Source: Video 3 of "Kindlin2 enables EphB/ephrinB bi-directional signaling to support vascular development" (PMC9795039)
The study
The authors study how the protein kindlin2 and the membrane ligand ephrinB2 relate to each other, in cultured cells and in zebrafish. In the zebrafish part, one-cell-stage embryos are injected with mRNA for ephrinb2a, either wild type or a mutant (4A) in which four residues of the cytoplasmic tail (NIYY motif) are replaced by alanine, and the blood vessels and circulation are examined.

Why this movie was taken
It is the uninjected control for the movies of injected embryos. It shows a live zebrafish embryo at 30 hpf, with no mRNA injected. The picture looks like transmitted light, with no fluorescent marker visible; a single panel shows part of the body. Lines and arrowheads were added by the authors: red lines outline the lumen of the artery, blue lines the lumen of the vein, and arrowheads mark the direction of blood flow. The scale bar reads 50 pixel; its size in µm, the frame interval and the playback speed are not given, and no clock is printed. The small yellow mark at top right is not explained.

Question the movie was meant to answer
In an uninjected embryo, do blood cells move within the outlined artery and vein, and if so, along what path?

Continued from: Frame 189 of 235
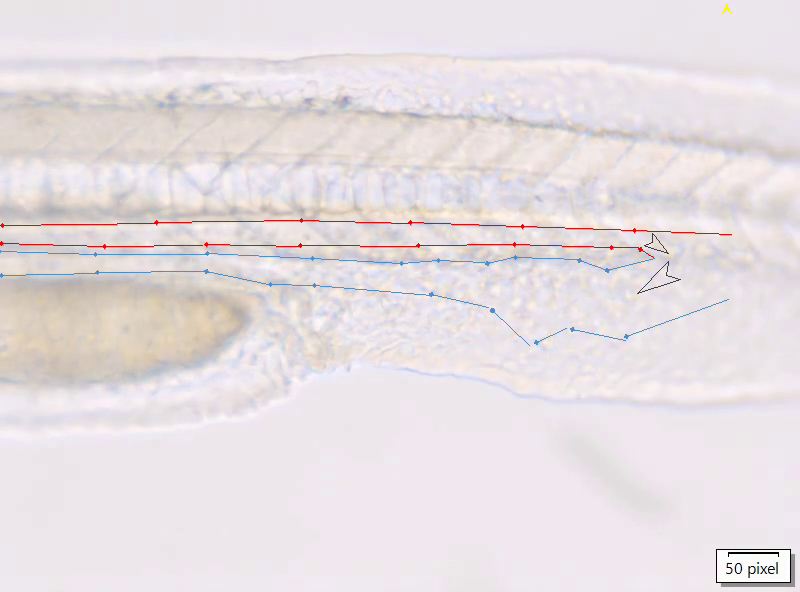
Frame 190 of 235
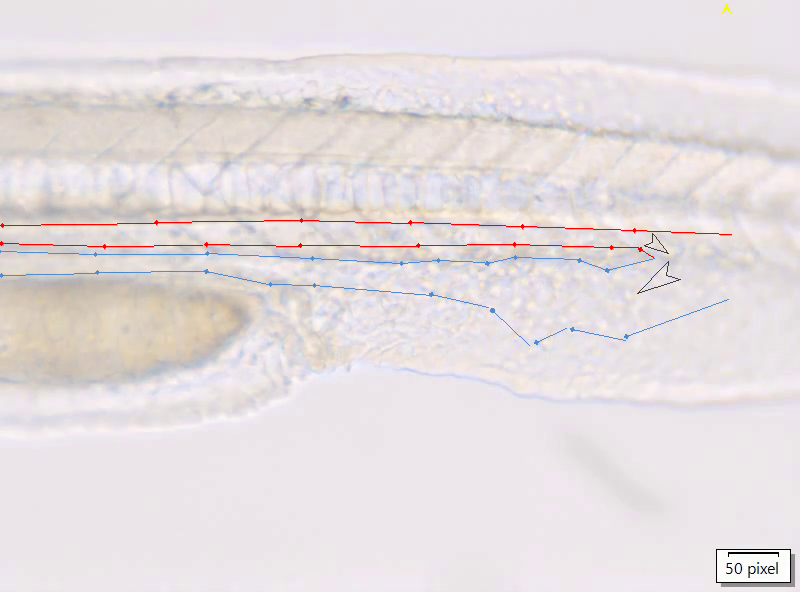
Blood moves on by several cell lengths in this step, which falls in a fast phase of the pulse, so the arterial pattern is renewed and few cells can be matched. In the tail, moving cells lie in both venous channels, including some along the curve where blood turns into the ventral one.

The tissue around the anal region and the ventral fin fold looks crisper too, so that sharpening is not blood arriving. Similar rounded cells continue outside the vein's ventral outline and through the island between the channels. Round shape alone therefore cannot identify a blood cell; displacement does. By that test the circulating cells are confined to the channels, and the rest are probably mesenchyme, endothelium or resident blood-forming cells. The creeping cell on the vein's ventral side remains distinct from the stream.

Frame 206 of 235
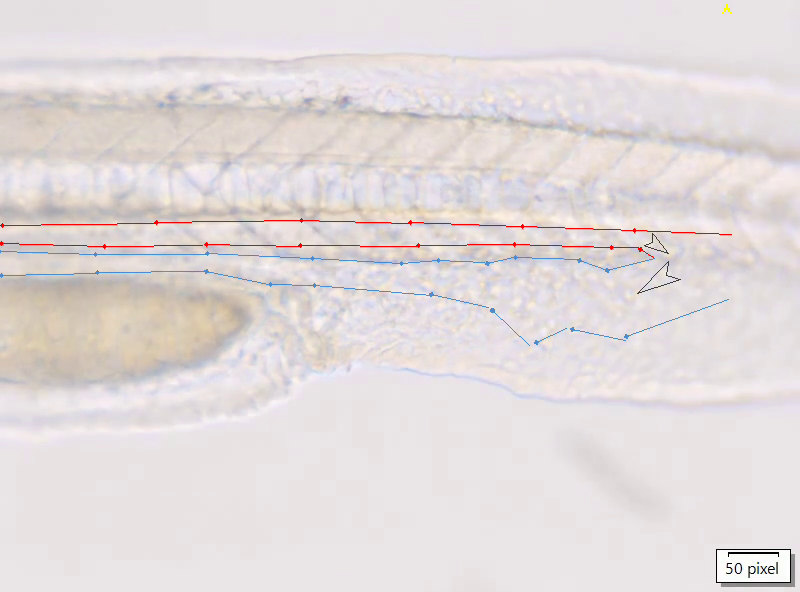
Arterial red cells run tailward through two more slow phases, around frames 194-195 and 204, and venous cells return headward. A run of cells passes headward along the ventral caudal channel between about frames 192 and 200.

A thin strip of tissue separates the two streams, and no moving cells cross it anywhere short of the turn. In other work, disturbed ephrinB2-EphB4 signalling can let artery and vein connect directly, so that blood short-circuits before reaching the tail. Here cells travel the full length of the artery in view before turning, which is good evidence against such a shunt in this uninjected embryo.

The cell on the vein's ventral side creeps faster, covering nearly two cell lengths headward, as if its remaining attachments are giving way.

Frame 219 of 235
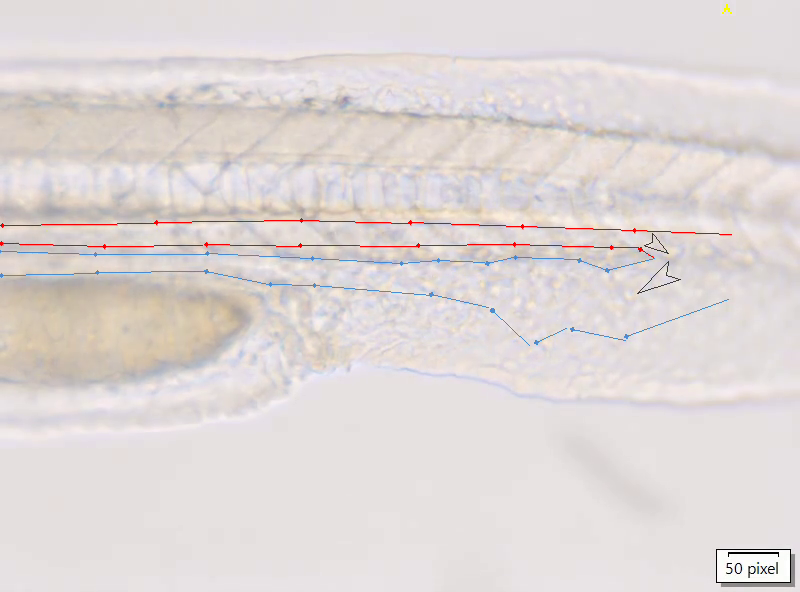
Circulation is unchanged: arterial cells slow around frame 213 and speed up after it, venous cells run headward, and both caudal channels carry blood. The slight dimming shared by the yolk and the open water says nothing about blood content.

The heart lies outside this view, but its rhythm can be read from the artery, whose slow phases keep coming about nine and a half frames apart. Some of the mottling over the lumen does stay in place. It is probably vessel wall and overlying muscle, seen superimposed because light crosses the whole trunk. The cell creeping on the vein's ventral side advances headward by between one and two more cell lengths, still far slower than the stream around it, so it remains in contact with the wall.

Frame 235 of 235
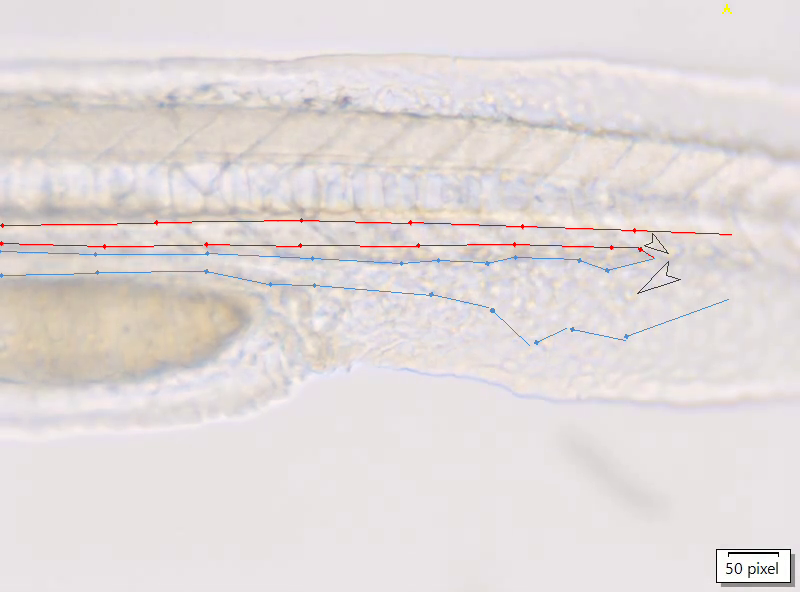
The embryo ends the movie with its circulation running as it began. Arterial cells move tailward, slowing around frames 222 and 232, and venous cells return headward. The once-resting cell on the vein's ventral side covers more ground here than in any earlier interval, roughly four cell lengths. It still has not reached the speed of the free stream, so it is loosening its hold rather than released.

For the question asked, blood cells do move within both outlined vessels. They run tailward in the artery, turn short of the tail tip, divide between a dorsal and a ventral channel around a still tissue island, and return headward in one vein.

As a baseline for the ephrinb2a-injected embryos, this embryo offers opposite flow in separate vessels, a regular arterial pulse, no shunt and no pooling. Speeds can be compared only in cell lengths per frame, because neither the frame interval nor the scale in micrometres is given.

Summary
In this uninjected 30 hpf zebrafish, the heart, outside the view, drives red cells round a simple loop. Cells run tailward in the artery beneath the notochord, turn short of the tail tip, and return headward through the caudal vein and the vein over the yolk extension. The body stays still throughout, so the movement belongs to the blood.

Arterial flow is pulsed. Its slow phases recur about every 9.5 frames, about 24 cycles over the movie. Cells then advance only one or two cell lengths per frame, against four or more in the surges. The venous stream averages about four cell lengths per frame, with a weaker swing of the same period. Cells are unevenly spaced: around frames 144-150 a dense group and a cell-poor stretch behind it travel tailward together. In the tail, venous blood divides around a still island of tissue. The dorsal channel is steadily occupied, while the ventral one nearly empties around frames 73-84 and 115-123. Fixed oblique streaks over the artery are probably muscle or segment boundaries, not blood.

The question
Blood cells do move within both outlined vessels. Through the whole movie they go tailward in the artery and headward in the vein. Around frames 123-127 a group can be followed round the turn and headward along the ventral channel. Direction within the dorsal channel is harder to read cell by cell, but its streaks drift headward. No moving cells cross the strip between artery and vein before the turn, and neither vessel pools blood. The path is therefore a normal loop, as the arrowheads mark. Real speed and heart rate stay unknown, because neither the frame interval nor the scale is given.

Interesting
1. One cell rests on the ventral side of the vein above the yolk extension and shifts only about one cell length in the first 170 frames. It then creeps headward with increasing speed, covering about eight more by frame 235, while the stream passes it. I am confident of the movement but unsure of its cause: a tethered red cell being released, or a crawling macrophage. Imaging gata1 and mpeg1 reporters together would decide.

2. The ventral venous channel carries cells in bouts while the dorsal one stays occupied. My confidence is high for the pattern and low for the cause, perhaps unequal resistance or the way cells divide at the turn. In other work this plexus later separates into a dorsal and a ventral vein (PMC6026200), and a growing difference in flow between neighbouring branches precedes pruning of one (PMC8318303). Following the same embryo with a kdrl reporter and labelled red cells would test whether early traffic predicts which branch lasts.

3. The pulse is still detectable in the vein, although with a smaller swing. My confidence is moderate, because fast cells are hard to match between frames. Filming heart, artery and vein together at a known, higher frame rate would give the delay and damping across the caudal bed.

